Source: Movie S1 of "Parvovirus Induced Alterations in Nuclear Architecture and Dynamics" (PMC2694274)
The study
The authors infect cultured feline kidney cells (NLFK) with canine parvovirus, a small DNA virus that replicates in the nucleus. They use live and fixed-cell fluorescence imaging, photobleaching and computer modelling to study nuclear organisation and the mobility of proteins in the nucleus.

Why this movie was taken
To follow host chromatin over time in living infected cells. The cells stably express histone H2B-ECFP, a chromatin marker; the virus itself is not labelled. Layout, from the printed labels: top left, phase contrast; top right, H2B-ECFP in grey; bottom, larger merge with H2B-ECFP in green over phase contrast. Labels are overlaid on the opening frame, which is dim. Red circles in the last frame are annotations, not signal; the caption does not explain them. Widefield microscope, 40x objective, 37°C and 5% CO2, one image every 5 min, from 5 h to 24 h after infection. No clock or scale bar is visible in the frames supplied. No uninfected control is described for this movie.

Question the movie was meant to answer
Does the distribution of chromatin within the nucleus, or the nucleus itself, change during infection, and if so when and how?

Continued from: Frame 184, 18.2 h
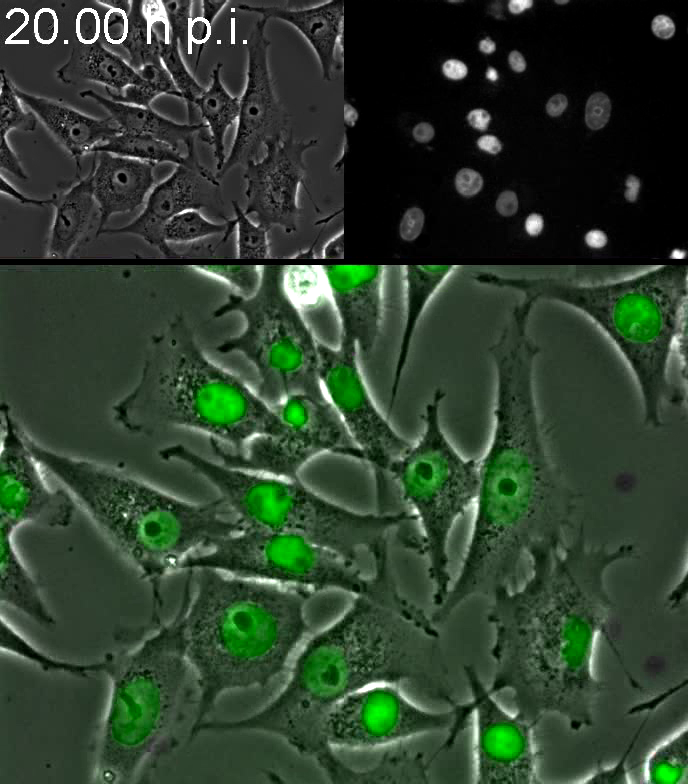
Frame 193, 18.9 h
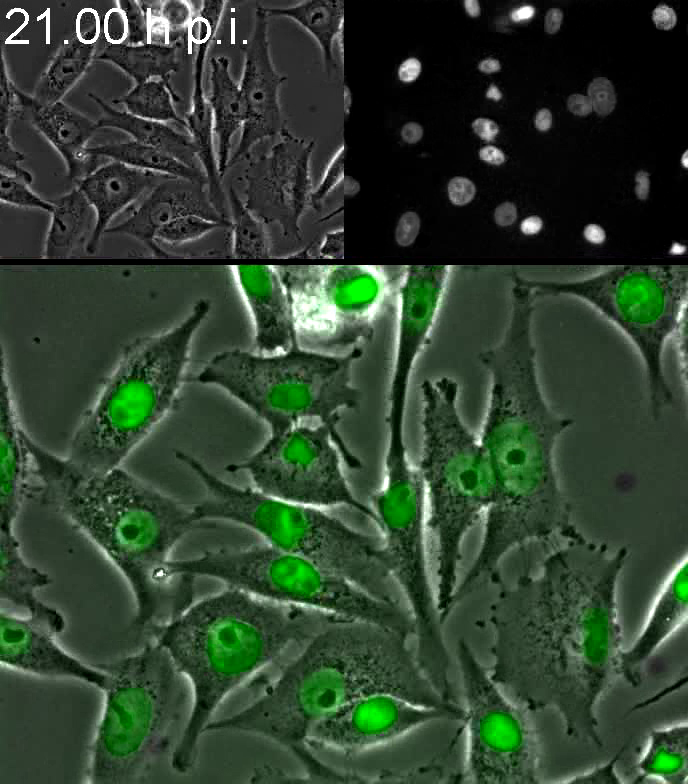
The two new daughters spread separately but remain tethered, and their nuclei stay unequal. By the printed 20.33 h one nucleus is broader and dimmer, as expected for decondensing chromatin. Its sister enlarges only slightly, stays bright, and by 21.00 h is drawn to a point facing the thread that still joins the two. Pulling by a chromatin bridge would explain both the pointed shape and the poor recovery; viral DNA damage is only one conceivable cause of such a bridge.

Their neighbours remain strongly motile: one stretches into a long spindle as it passes the daughters, and another slides until its nucleus abuts or overlaps the large oval nucleus. The notched nucleus lengthens inside its broadly spread cell.

The bright cell's daughters, born at about 18.3 h, now have patchy nuclei, with dark areas separated by brighter chromatin; nucleoli re-forming after mitosis could account for some of this. At the edge of the field, a bright elongated nucleus lies beside the phase-bright body, perhaps in a rounding cell. In two large nuclei that have not divided since 5 h, the nucleolar hole has shrunk within a denser ring of chromatin, and both nuclei are now about 1.8 to 2 times their 5 h outline.

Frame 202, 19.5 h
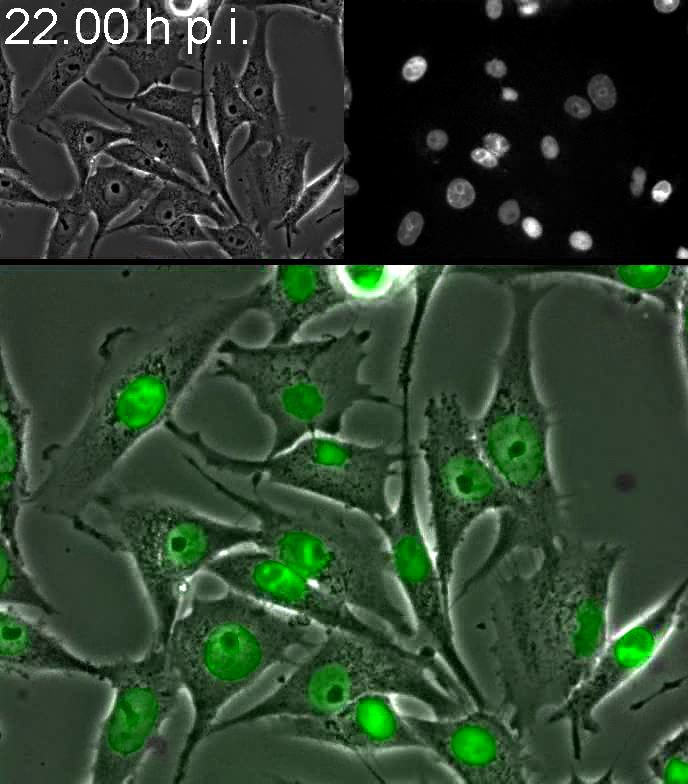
One more cell enters mitosis, while the latest daughters are still tethered. At the edge of the field the cell with the bright, elongated H2B-ECFP nucleus pulls in by the printed 21.33 h and is a phase-bright sphere by 21.67 h. Its chromatin then forms a dense, irregular bar, fitting a metaphase plate, but it is leaving view, so the outcome may not be seen.

The fine thread between the unequal daughters persists to 22.00 h, about two hours after they separated, and faint H2B signal appears to follow it. A lingering chromatin bridge is therefore the best reading, though the signal is close to background and a long-lived membrane bridge would look similar. The daughter with the larger nucleus flattens further, its nuclear outline becoming slightly scalloped, while its sister spreads sideways on long processes.

The overlapping nuclei separate, and the two patchy sister nuclei come together, as their cells migrate. Their chromatin is now strongly uneven, with a bright bar and rims around dark areas. In the large nuclei that have not divided here, a bright ring surrounds a small nucleolar hole, with dimmer chromatin beyond it. Rearrangement of chromatin is thus visible in several nuclei by 22.00 h.

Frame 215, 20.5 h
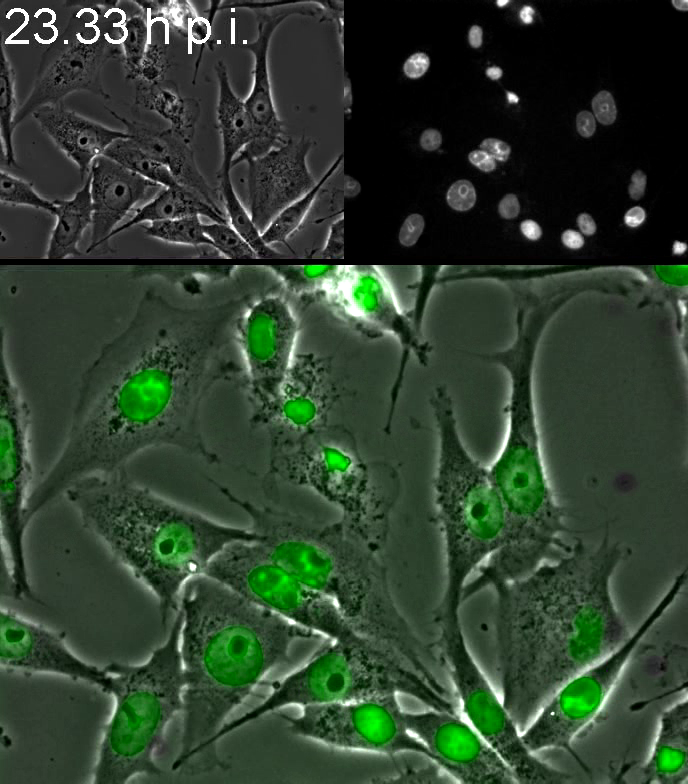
The two latest daughters collapse together and most likely die, the clearest death in this movie. At the printed 22.67 h both are still spread. By 23.00 h their cytoplasm is coarse and granular with barely visible margins, and their H2B-ECFP chromatin has shrunk into small, dense, angular bodies. The nuclei lose about a quarter and an eighth of their area while keeping their histone signal, so the chromatin has condensed rather than leaked away. Fading of the cell bodies in phase suggests leaking membranes, a necrotic-like end, and no mitotic rounding precedes the condensation. The smaller nucleus still points a tail at its sister along the line of the old thread, favouring a chromatin bridge. Dying together fits a shared division fault or a common infection; the movie cannot separate these.

The phase-bright cell at the edge of the field has probably separated its chromosomes: at 22.33 h two chromatin masses lie apart, one of them cut off by the edge, and by 23.33 h the daughter in view is flattening with patchy, decondensing chromatin. A spindle-shaped cell moves quickly away from its broken contact, and another cell retracts, then re-spreads. Several surviving nuclei keep their uneven or ringed chromatin.

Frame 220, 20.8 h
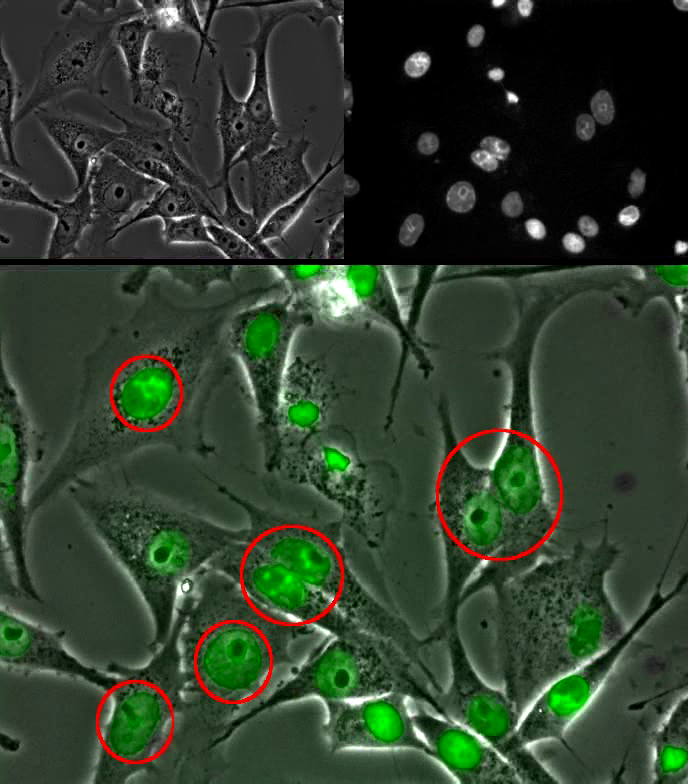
By 23.67 h, the last printed time, several interphase cells have visibly reorganised nuclei. In the circled large round nucleus and the larger of the circled adjacent pair, H2B-ECFP chromatin forms a bright ring around a small nucleolar hole, with dimmer, uneven zones between it and the rim. Both nuclei had stayed in interphase since 5 h and grew greatly before this; the larger of the pair has lately narrowed with its cell. The ring built up over several hours, from about 16 to 18 h in one and about 20 h in the other. The two touching circled nuclei, sisters from the division at about 18.3 h, hold bright clumps separated by dark gaps. I therefore no longer treat chromatin reaching the rim as evidence against displacement, because expanding viral replication compartments could lie between rim and nucleolus. The circles may mark such cells, but without a viral label or uninfected control, natural nucleolar and heterochromatin patterns remain possible.

The collapsed sisters stay condensed in granular remnants, supporting death. At the edge of the field, the formerly rounded cell flattens with a smooth oval nucleus near another, favouring mitotic exit. Infection in this culture may thus be asynchronous: some cells divided late while others may carry replicating virus.

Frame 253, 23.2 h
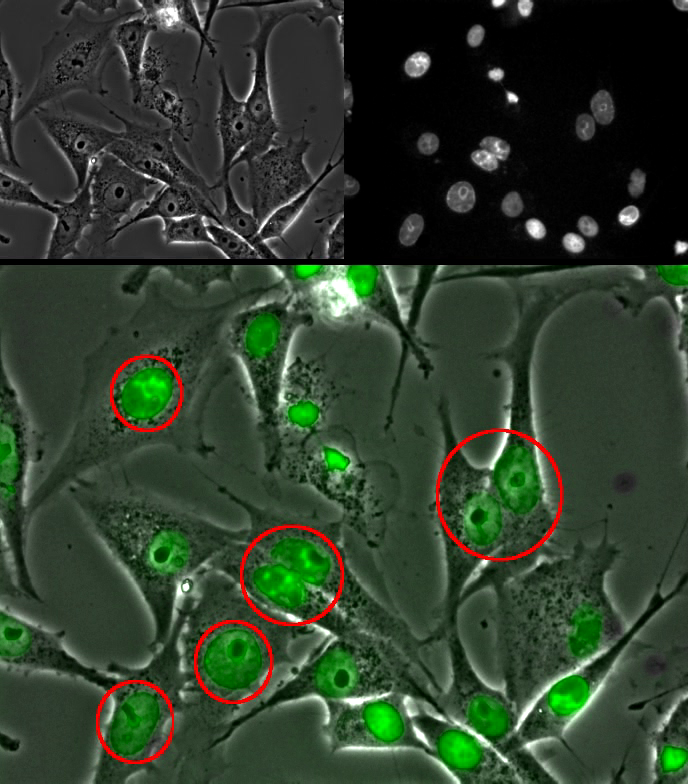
The cells show no change: every nucleus, cytoplasmic granule and cell edge stays fixed, which migrating cells could not manage for over two hours. The movie has stopped on its last picture, the one printed 23.67 h, so the stillness says nothing about stable chromatin or halted infection.

The end state still shows a contrast. In the circled nuclei, H2B-ECFP chromatin is uneven, gathered to varying degrees into clumps or around nucleolar holes, whereas several uncircled nuclei are smaller, brighter and more even. Time since division does not explain this: two of the small, even nuclei descend from a division near 10 h, while the clumped touching pair was born at about 18.3 h. In other work on canine parvovirus in these cells, marginalised host chromatin at 24 h marks infected nuclei (PMC9773396), so the circled cells are probably the more advanced infections. The pattern here is, however, more a ring around the nucleolus than a gain at the rim. The dead sisters keep condensed chromatin, with faint, rounded membrane blisters beside one of them, fitting membrane failure. Without a viral label or uninfected control, neither change can be firmly attributed to the virus.

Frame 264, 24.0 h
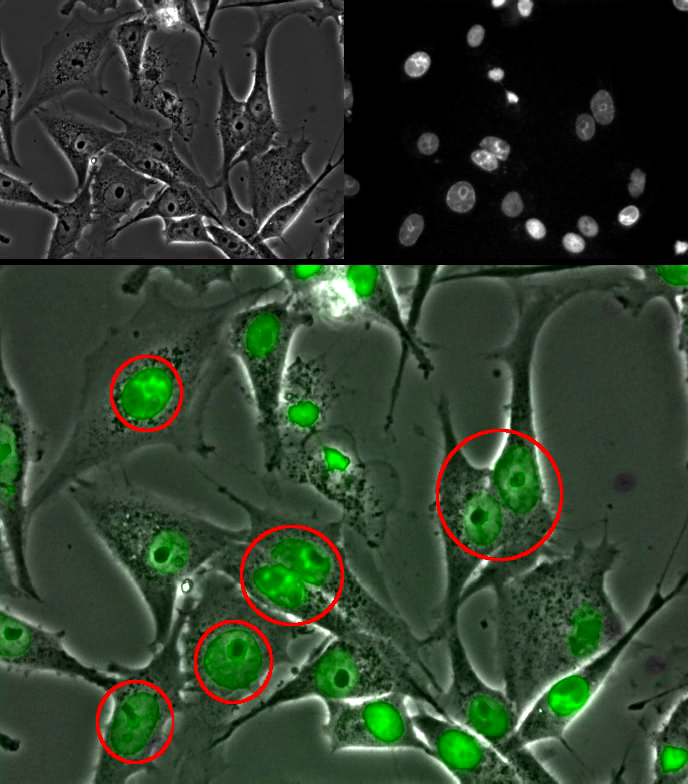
The cells do not change: even the granules in the cytoplasm and the blisters beside the dead sister stay fixed, so this is still the held 23.67 h picture and adds no new time to the infection.

As an endpoint, it shows a mixed population. The circled nuclei carry uneven H2B-ECFP chromatin, in clumps or in rings around nucleolar holes, as expected if viral replication compartments were taking up the space between. The circles are only a partial guide, since some uncircled nuclei also have large holes. Two of these, sisters from the division near 11 h, keep an open nucleolar hole with little or no bright ring, so a hole alone does not mark the rearrangement. The notched nucleus is still single in its spread cell, which fits failed cytokinesis. The movie therefore suggests chromatin rearrangement and strong nuclear growth in some cells, with division and death in others, but cannot tie any of these to the virus.

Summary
Canine parvovirus needs the host's S-phase machinery, and in other work marginalised host chromatin marks infected nuclei at 24 h (PMC9773396). H2B-ECFP maps that chromatin. At a printed 5 h after infection, the flat interphase cells carried chromatin through most of each nucleus, around dark holes that are probably nucleoli. The culture kept cycling: eight cells in view entered mitosis between 7.33 and 19 h, one at the edge of the field probably did at 18 h, and another divided, probably, after 21.67 h. Vigorous blebbing around 11 and 16 h belonged to mitotic exit, but the second of these cells probably failed cytokinesis.

Meanwhile some interphase nuclei grew and became uneven. Chromatin gathered in a ring around a shrinking nucleolar hole, or in clumps, with dimmer zones between. Two sisters separated at about 19.33 h, stayed joined by a thread, and collapsed at 23.00 h with condensed chromatin. Infection, if it drives these changes, was evidently asynchronous. The earliest and last frames are held pictures; the last real one is 23.67 h.

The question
Yes for some nuclei, but the cause is open. Two circled nuclei can be followed from 5 h without dividing. Their outlines roughly double (by about 21 h in one, by the end in the other; the first then narrows with its cell). The nucleolar hole first enlarges, to about 12 to 14 h, then shrinks, and chromatin around it rises from about equal to the nuclear average to 15 to 20% above it. This ring appears at about 16 to 18 h in one nucleus and about 20 h in the other. I found no matching gain at the nuclear rim. A third circled nucleus becomes reticular after about 20.7 h, and a circled sister pair turns clumped within 2 to 3 h of its birth at 18.3 h. Uncircled sisters from the 10.67 h division keep an open hole with little or no ring. Cells that divided had also enlarged beforehand, by about a quarter, so growth alone is not viral. Virus-driven displacement fits, but without a viral label, an uninfected control or optical sections, the movie cannot demonstrate it.

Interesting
1. The sisters that died together (23.00 h) had unequal nuclei and a thread between them from 20.00 h onwards, with faint H2B signal along it. The smaller nucleus held about 85% of its sister's signal, so gross missegregation is unlikely. A chromatin bridge from damaged or incompletely replicated DNA could explain this; I am confident of the deaths, not of the cause. Image H2B at high resolution with NS1, γH2AX and membrane-permeability markers.

2. A cell whose two chromatin masses stayed at the division plane from 16.00 h held one notched nucleus at 17.67 h and still did at the end. Failed cytokinesis, leaving a tetraploid cell, is likely but unproven, since sisters might overlap. Add a membrane marker, measure DNA content and compare its frequency with mock-infected cells.

3. Time since division does not predict chromatin pattern: two small, bright, even nuclei at the end descend from a division near 10 h, while the strongly clumped circled pair was born at 18.3 h. Its mother's H2B signal rose about 80% before mitosis, so she had probably passed through S phase and may have handed on an infection already under way, or the clumps may only be nuclei rebuilding after mitosis. I am confident of the lineages, unsure of the link. Track lineages with a PCNA or FUCCI reporter and a viral label, with mock controls.

